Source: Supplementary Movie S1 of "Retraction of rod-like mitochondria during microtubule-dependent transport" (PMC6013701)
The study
The authors image mitochondria in cultured, immortalised Xenopus laevis melanophores (pigment cells, also called melanocytes in the paper), track single rod-shaped mitochondria with subpixel precision, and measure their position and length over time to learn how teams of microtubule motors work on elongated cargo.

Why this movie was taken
It is an overview of the cell system used for tracking. The cells stably express EGFP-XTP, a Xenopus tau-like protein that labels microtubules (green). Mitochondria are stained with MitoTracker Deep Red FM (red). Before observation, cells were treated for 30 min with latrunculin B to depolymerise actin filaments. It is a single-panel, two-colour confocal time-lapse. The fixed green arrows and arrowhead were added by the authors to point out some mitochondria. The caption gives 0.1 frame/s during 295 s; the file has 37 frames, which does not match exactly, so the frame interval is uncertain (about 8 to 10 s). No clock or scale bar is visible in the frames provided.

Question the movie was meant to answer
How do mitochondria of different shapes behave over time in relation to the microtubules?

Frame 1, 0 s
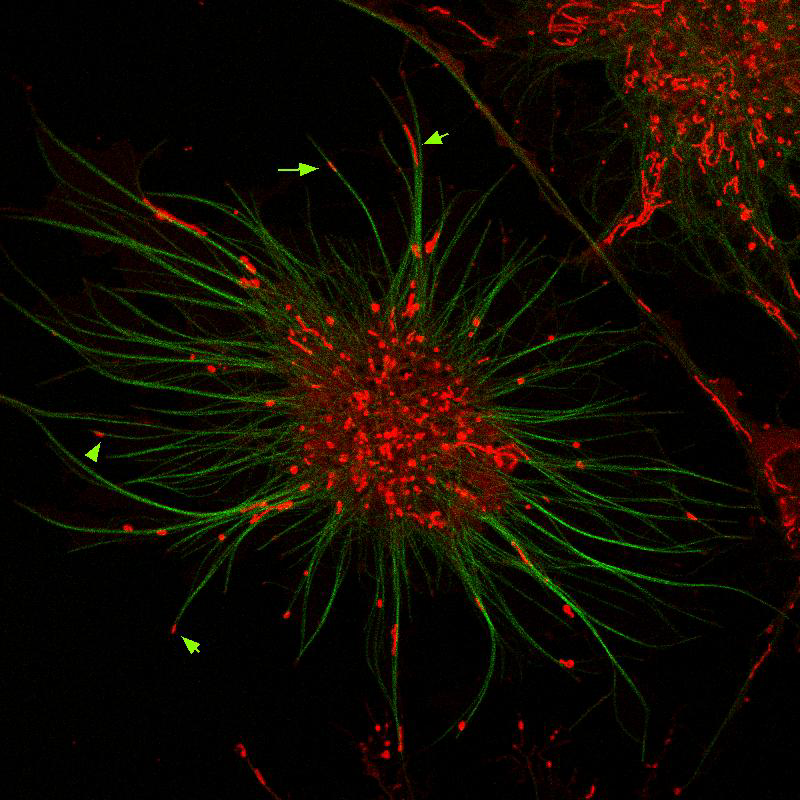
The microtubules of this melanophore form a radial array that serves as track for its organelles, and EGFP-XTP marks them as curved fibres fanning out from a crowded centre. From other work on melanophores, most minus ends lie near the centre and plus ends toward the margin, so dynein generally pulls cargo inward and kinesins carry it outward. A mitochondrion can engage several motors along its length, so their combined pull may move, stretch, compress or bend it. Latrunculin B should have removed most actin filaments, along with myosin-driven transport and much of the actin tethering, leaving microtubules as the main track. The movie can then test how mitochondrial shape and motion relate to those tracks.

At this moment most mitochondria are short rods or round bodies packed around the cell centre, with MitoTracker showing far fewer along the arms. The peripheral rods lie parallel to their microtubules, including the long one at the upper arrow, as expected if motors or linkers hold them there; some small ones sit near the visible fibre ends. The neighbouring cell keeps longer, winding mitochondria, so the central cell's fragmented look is not shared by all. The thick fibres are probably microtubule bundles, which the tau-like reporter might itself promote. One frame cannot show which mitochondria are moving.

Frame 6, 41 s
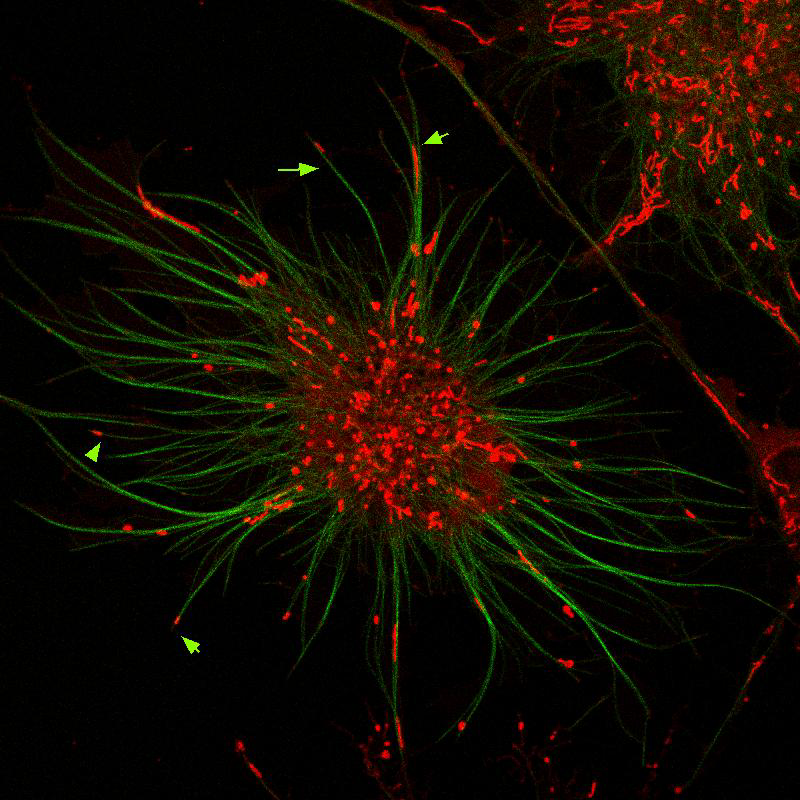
Individual mitochondria are moving in opposite directions along a microtubule array that stays largely in place, so transport is under local control rather than a cell-wide inward or outward sweep. The small mitochondrion at the left upper arrow runs outward nearly two body lengths during the first 25 s, then stalls with a short stretch of fainter fibre still ahead of it, so the end of the track is not an obvious cause; balanced motors or a tether would do the same. On a neighbouring bundle the long rod, whose outer part began on a diverging branch, slides inward about half its length, leaves that branch and comes to lie on the shared bundle, parallel to its fibres. If plus ends face outward here, kinesin probably dominates on the first and dynein on the second, though sliding of microtubules within a bundle could contribute.

Shape changes as well. The long mitochondrion in the upper-left arm advances outward and its leading end curves onto a diverging fibre, which suggests motors there engaged a second track. Nearer the centre, a hooked mitochondrion folds into a compact zigzag, perhaps compressed by opposing pulls or by a blocked end. The mitochondrion at the arrowhead barely moves, so lying on a microtubule does not guarantee transport; the one at the lower arrow backs inward by nearly one body length from its fibre tip.

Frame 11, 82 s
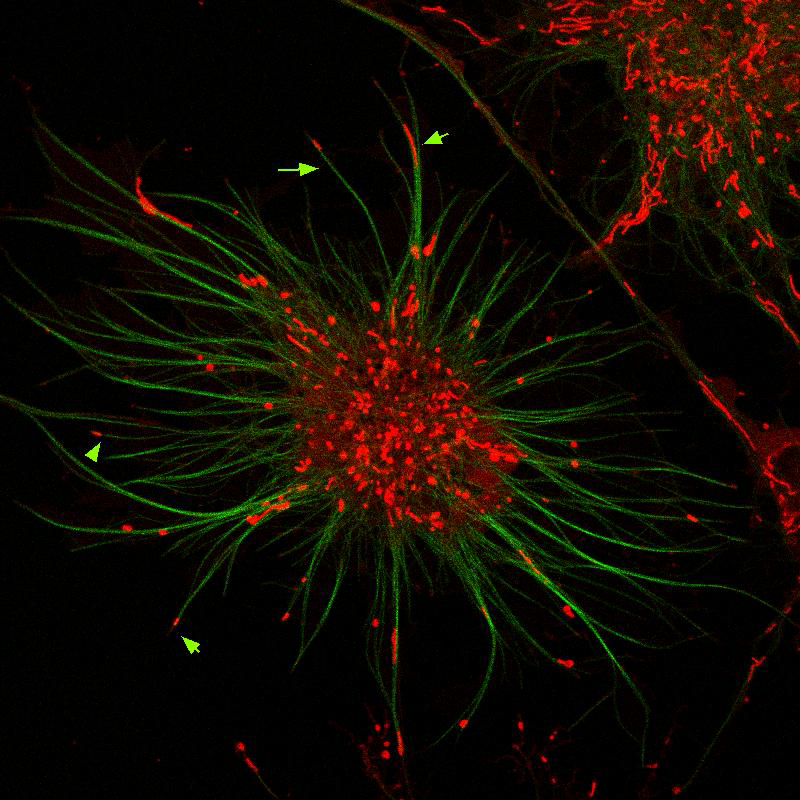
Motor teams are now changing the direction of one mitochondrion and probably splitting another. The long rod at the upper right arrow, which had been sliding inward, pauses at about 49 s, has reversed by 57 s and runs outward, its leading tip bending back onto the branch it had left. By 82 s it is almost exactly where it began, with the same length. Since its tracks stay in place, the balance between opposing motors probably shifted, although sliding within the bundle remains possible. The upper-left mitochondrion likewise creeps further along its diverging fibre, its rear following through the bend, so one end can take a branch while the rest stays on the bundle.

The zigzag mitochondrion near the centre extends an inward tail by about 57 s; by 66 s a small separate body lies ahead of it and then moves further inward while the parent stays folded. That suggests fission, perhaps aided by dynein pulling on the tail; in other cells, motor pulling on mitochondria is enough to draw out a tail that then breaks off (PMC10998583). A thin connection or a mitochondrion entering focus could look similar.

The small mitochondria at the left upper arrow, lower arrow and arrowhead hardly move, consistent with tethering or balanced motors.

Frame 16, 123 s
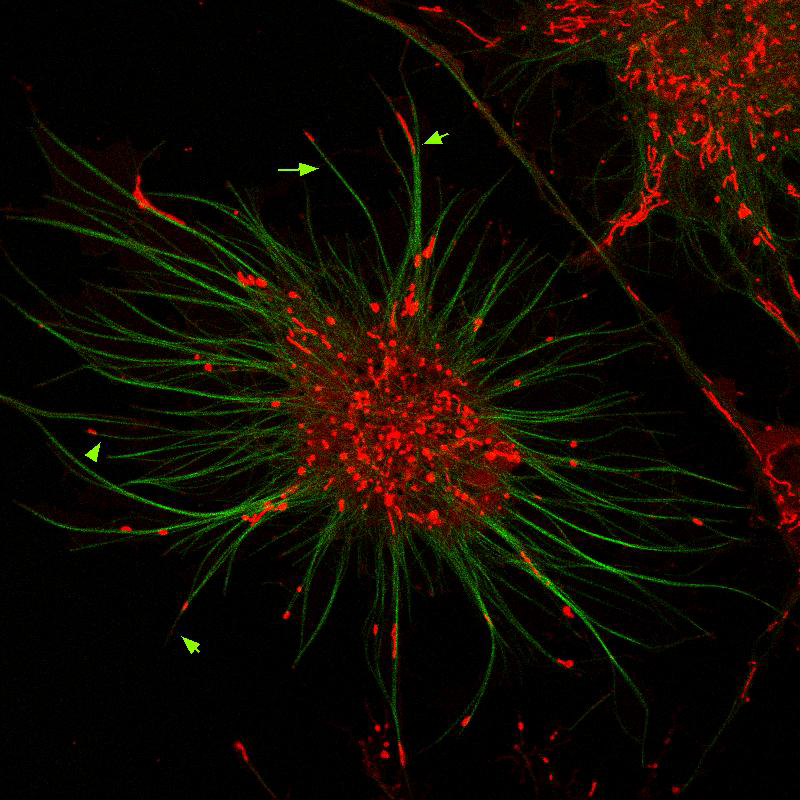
Motor teams now reposition several mitochondria at once, still each on its own track. The mitochondrion at the lower arrow, nearly immobile since about 41 s, backs inward by more than a body length between 82 and 107 s and then pauses. Reaching the periphery was therefore not a permanent anchor; probably dynein gained the upper hand or a tether released. A thin, faint length of fibre now reaches beyond where this mitochondrion first sat, so this tip has probably lengthened outward while its cargo went the other way. By contrast, the mitochondrion at the left upper arrow resumes its outward move in steps and reaches the visible end of its fibre, so its earlier stall was not the end of the track.

The upper-right rod keeps moving outward, past its starting position, and now lies mostly on the branch. In the upper-left mitochondrion, the rear advances while the leading tip hardly moves, sharpening the bend. That suggests compression, with motors pushing the rear against a held or stalled front.

The small body near the zigzag mitochondrion moves slightly further inward while the parent stays folded. Their independent motion strengthens the case for separation, although fission itself was not resolved.

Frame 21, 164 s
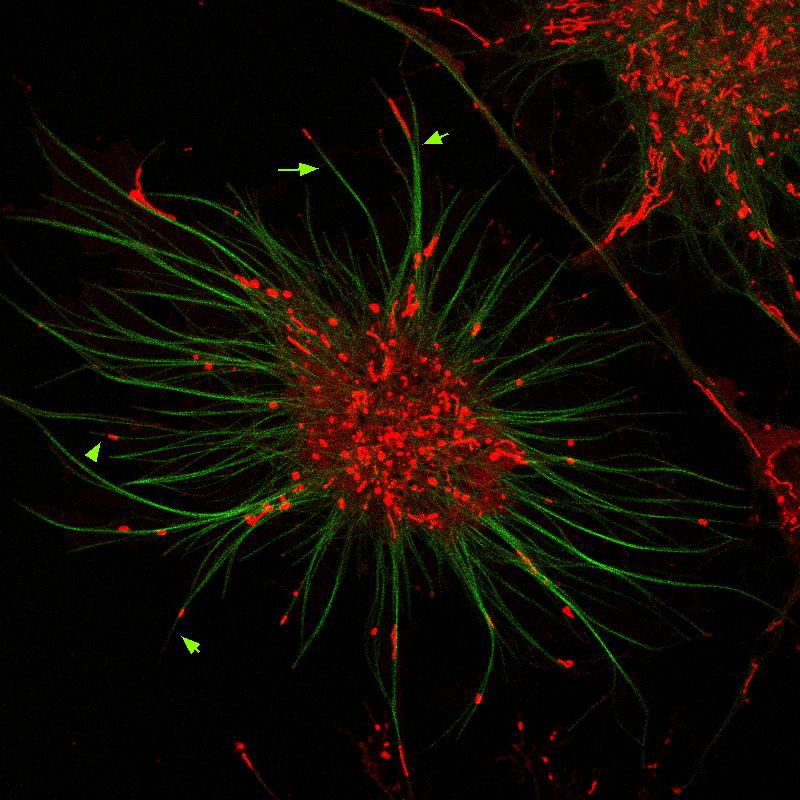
Mitochondria that had been parked now start moving, and several run inward, so standing still was a pause rather than a permanent anchor. The mitochondrion at the arrowhead, nearly immobile until about 131 s, runs toward the cell centre until 148 s and then stops. Another, on a curved fibre below the cell body, runs inward and halts at about the same time. Both stay on their tracks, so brief bouts of dynein dominance probably drive them. At the lower arrow the mitochondrion instead creeps slightly back outward, reversing its earlier retreat.

Near the centre, the folded zigzag opens out between 131 and 148 s, and another compact body separates inward, leaving a row of beads along the fibres. Opposing pull may be stretching it apart, though thin connections between beads could remain unresolved.

In the upper-left mitochondrion the rear keeps advancing and material gathers into a knot at the bend, supporting compression behind a held front. The upper-right rod continues outward along its branch.

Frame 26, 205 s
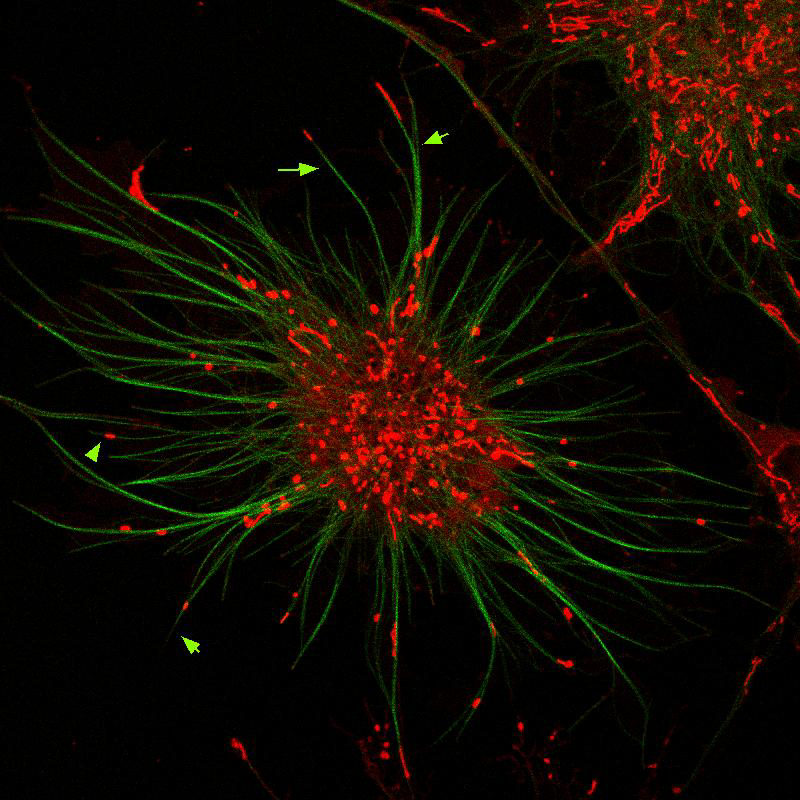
Motor teams are now mostly reshaping mitochondria rather than carrying them far, showing that force along one organelle can become deformation instead of travel. In the upper-left mitochondrion the rear keeps moving up while the tip hardly moves, so the body shortens and thickens around the bend. Its total MitoTracker signal changes little as it shortens, which favours compression against a held front over part of the body tilting out of focus.

In the row of beads near the centre, the outermost body stretches outward by 188 s, and by 205 s a small body lies ahead of it on a thin fibre. This resembles the earlier inward separation but points the other way, probably kinesin pulling at the outer end; a thin connection may remain. Just inward, two rods lying nearly end to end close the gap between them by 172 s and stay continuous afterwards, as fusion or a lasting end-to-end contact would produce. The joined rod's outer end then draws inward, so it and a parallel rod look like a hairpin around a small body at the bend, but a dimmer gap shows they are not one continuous organelle.

The upper-right rod slides further outward along its branch with its shape kept. The lower-arrow mitochondrion turns slightly inward again, the arrowhead one creeps outward, and a small one just below the cell body, parked since about 131 s, turns inward after 188 s.

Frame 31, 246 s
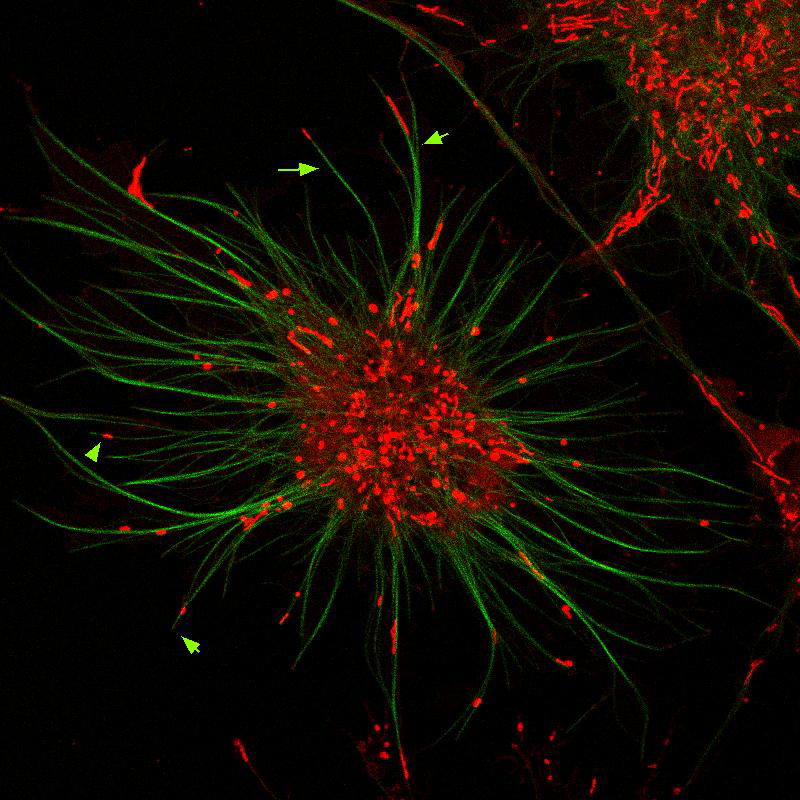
Motor teams again reverse direction and stretch mitochondria that had been compressed or clustered, so neither travel direction nor deformation is fixed. The upper-right rod hardly moves until about 229 s, then slides inward along its branch, leaving visible track ahead of it. Running out of track is therefore an unlikely reason for the turn; dynein probably regained the advantage, though sliding microtubules remain possible. At the lower arrow the track itself gives way: the thin fibre beyond the mitochondrion, at its longest by about 229 s, loses more than half of that exposed length by 238 s, while the mitochondrion hardly shifts. Such a sudden shortening suggests that the arm's tip let go and recoiled, or that its microtubules depolymerised.

In the upper-left mitochondrion the tip now extends outward while the knot at the bend stays put, so the held front has probably been released and compression is partly relaxing.

Near the centre, the small body ahead of the bead row moves further outward while its neighbour draws into a smoother rod, strengthening the case for separation. Above the cell body, two mitochondria that had come to touch pull apart, one a rod moving outward on its own fibre, the other drawing in a tail and staying compact on the adjacent bundle. They sat on separate fibres at the start, so neighbours parting is more likely than fission. The two rods that met end to end remain continuous, whereas the hairpin keeps its dim gap.

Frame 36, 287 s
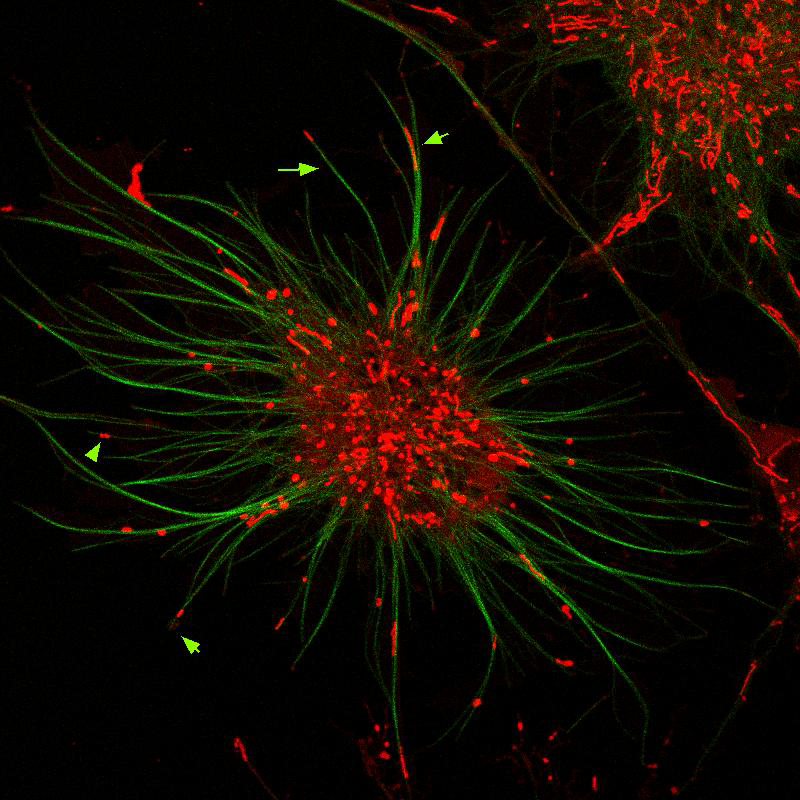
Dynein probably keeps the advantage on the upper-right rod, which slides inward slowly at first, then faster after about 254 s. By 287 s its rear trails on the branch and its leading part is back on the shared bundle, retracing the path of its outward trip. The rod stays nearly straight and about the same length, as expected if its motors pull together along a track that stays in place.

In the upper-left mitochondrion, the tip pulls back and rounds into a knob near the thick knot. The extension was therefore only temporary, so the earlier suggestion that its front had been released looks too strong; tension along the organelle probably fluctuates.

At the lower arrow, the shortened fibre now ends in a small swelling just beyond the mitochondrion. Cytoplasm and membrane have probably gathered there as the arm's tip drew back, which favours recoil of the whole tip over microtubule loss alone. The mitochondrion stays on its track and creeps slightly outward, toward the swelling.

Near the cell centre, the two rods of the hairpin keep the dim gap at their bend, so they are closely placed neighbours rather than one folded organelle. Below the cell body, a small mitochondrion moves inward while the rod just beyond it creeps outward, so motor balance is set for each cargo. The marked mitochondrion at the arrowhead barely shifts.

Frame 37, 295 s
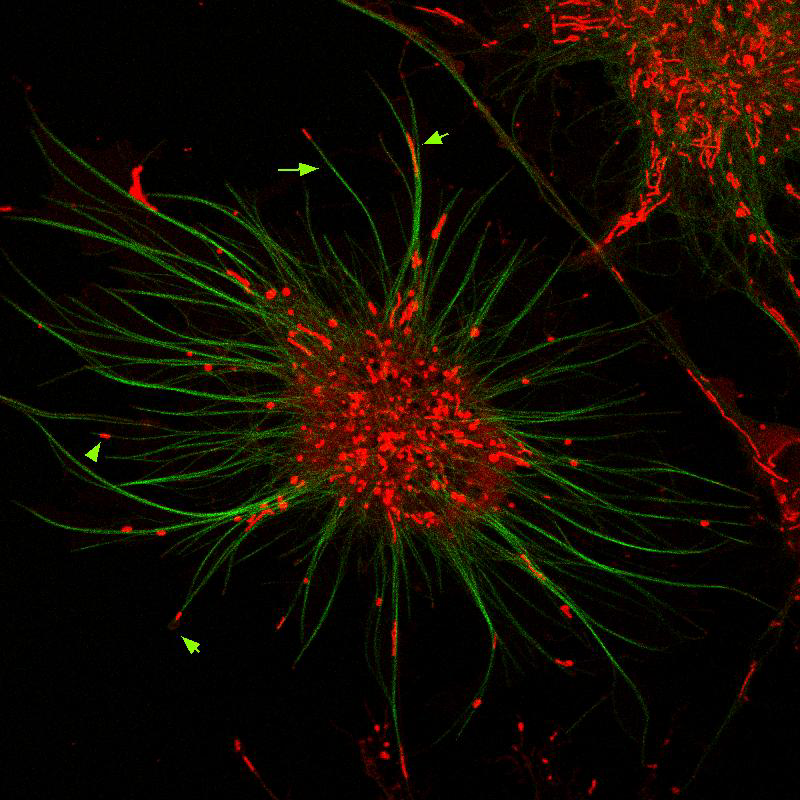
Dynein probably still has the advantage on the upper-right rod, which slides a little further inward onto the shared bundle in this single-frame step, keeping about the same length. Most other mitochondria along the arms, including the three other marked ones, shift little more than their tracks waver, so they are either pausing or balanced.

The upper-left mitochondrion keeps its knot and drawn-in tip, so the earlier retraction has not reversed. The swelling at the tip of the lower-arrow fibre also persists. Near the cell centre, the two rods of the hairpin still show a gap at their bend, as separate neighbours would. The small bodies packed in the centre rearrange too much between frames to follow individually, so fission or fusion there cannot be judged.

Across the movie, neighbouring mitochondria paused, reversed and deformed independently on a largely stable array. This fits motor balance being set for each organelle, with longer ones able to bend onto a second track, although the motors themselves were never seen.

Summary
In this melanophore, mitochondria use a radial array of XTP-labelled microtubules as tracks, with most actin presumably removed by latrunculin B. The array kept its layout for 295 s, apart from the tip at the lower arrow, which lengthened, shortened abruptly between 229 and 238 s and then swelled. Mitochondria moved independently, probably because each has its own balance of kinesin and dynein. The small mitochondrion at the left upper arrow ran outward in the first 25 s, stalled, moved on between 82 and 131 s, then stayed near its fibre end. The rod at the upper right arrow slid inward off a branch, reversed at about 49 to 57 s, returned to the branch and ran far out along it, then slid back to the shared bundle after about 229 s. The upper-left mitochondrion bent onto a second fibre by 82 s, and its rear then caught up with a stalled tip, forming a knot by 164 s. Near the centre, a folded mitochondrion became a row of beads by 164 s, and two other rods joined end to end by 172 s. The mitochondria at the arrowhead and lower arrow alternated between long pauses and short inward or outward moves.

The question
The movie answers this partly. Small mitochondria moved as units along single fibres, in short runs separated by pauses (left upper arrow, 0 to 25 s; arrowhead, 131 to 148 s). Rods stayed aligned with their microtubules. One nearly straight rod passed between a branch and the shared bundle, and reversed twice, while its length varied by less than about a tenth (0, 49, 221 and 295 s), whereas the long upper-left one bent, shortened and thickened (0, 82, 164 and 246 s). Length therefore makes bending and reaching a second track possible but does not dictate them. Only a few mitochondria can be followed, and without a scale bar or exact frame interval, absolute lengths and speeds are unknown. Microtubule polarity and motors are not labelled, and the crowded centre cannot be resolved.

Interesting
1. The neighbouring cell has longer, winding mitochondria and finer, dimmer microtubules than the central cell. High XTP might bundle microtubules and alter mitochondrial transport, as tau overexpression hinders kinesin transport in axons (PMC7522022). Latrunculin B alone is an unlikely reason for the short mitochondria, since it lengthens them in this cell line (PMC10008531); cell health could differ. The contrast is clear, its cause a guess. Compare mitochondrial length with XTP level across many cells, with and without latrunculin.

2. The upper-left mitochondrion kept its knot from about 164 s to the end. Its front may be tethered or jammed where fibres diverge. The shortening is clear; compression is likely, since its total MitoTracker signal did not fall as it shortened, though some tilting is possible. Volume imaging with acute dynein or kinesin inhibition would test it.

3. Bodies separated from the folded mitochondrion inward (66 s, 148 s) and outward (205 s). Opposing motors may assist fission; in other cells, pulling by recruited kinesin draws out a tail that then breaks off, with Drp1 involved (PMC10998583). I am moderately confident they separated, unsure that motors drove it. Image a matrix marker and Drp1, test continuity by photoactivation, and repeat with motors or Drp1 inhibited.

4. The fibre tip at the lower arrow shortened abruptly by 238 s and later ended in a swelling, while its mitochondrion hardly moved. The shortening and swelling are faint but visible; recoil of a detached arm tip is a guess. A membrane marker and a microtubule plus-end marker would separate recoil from depolymerisation.

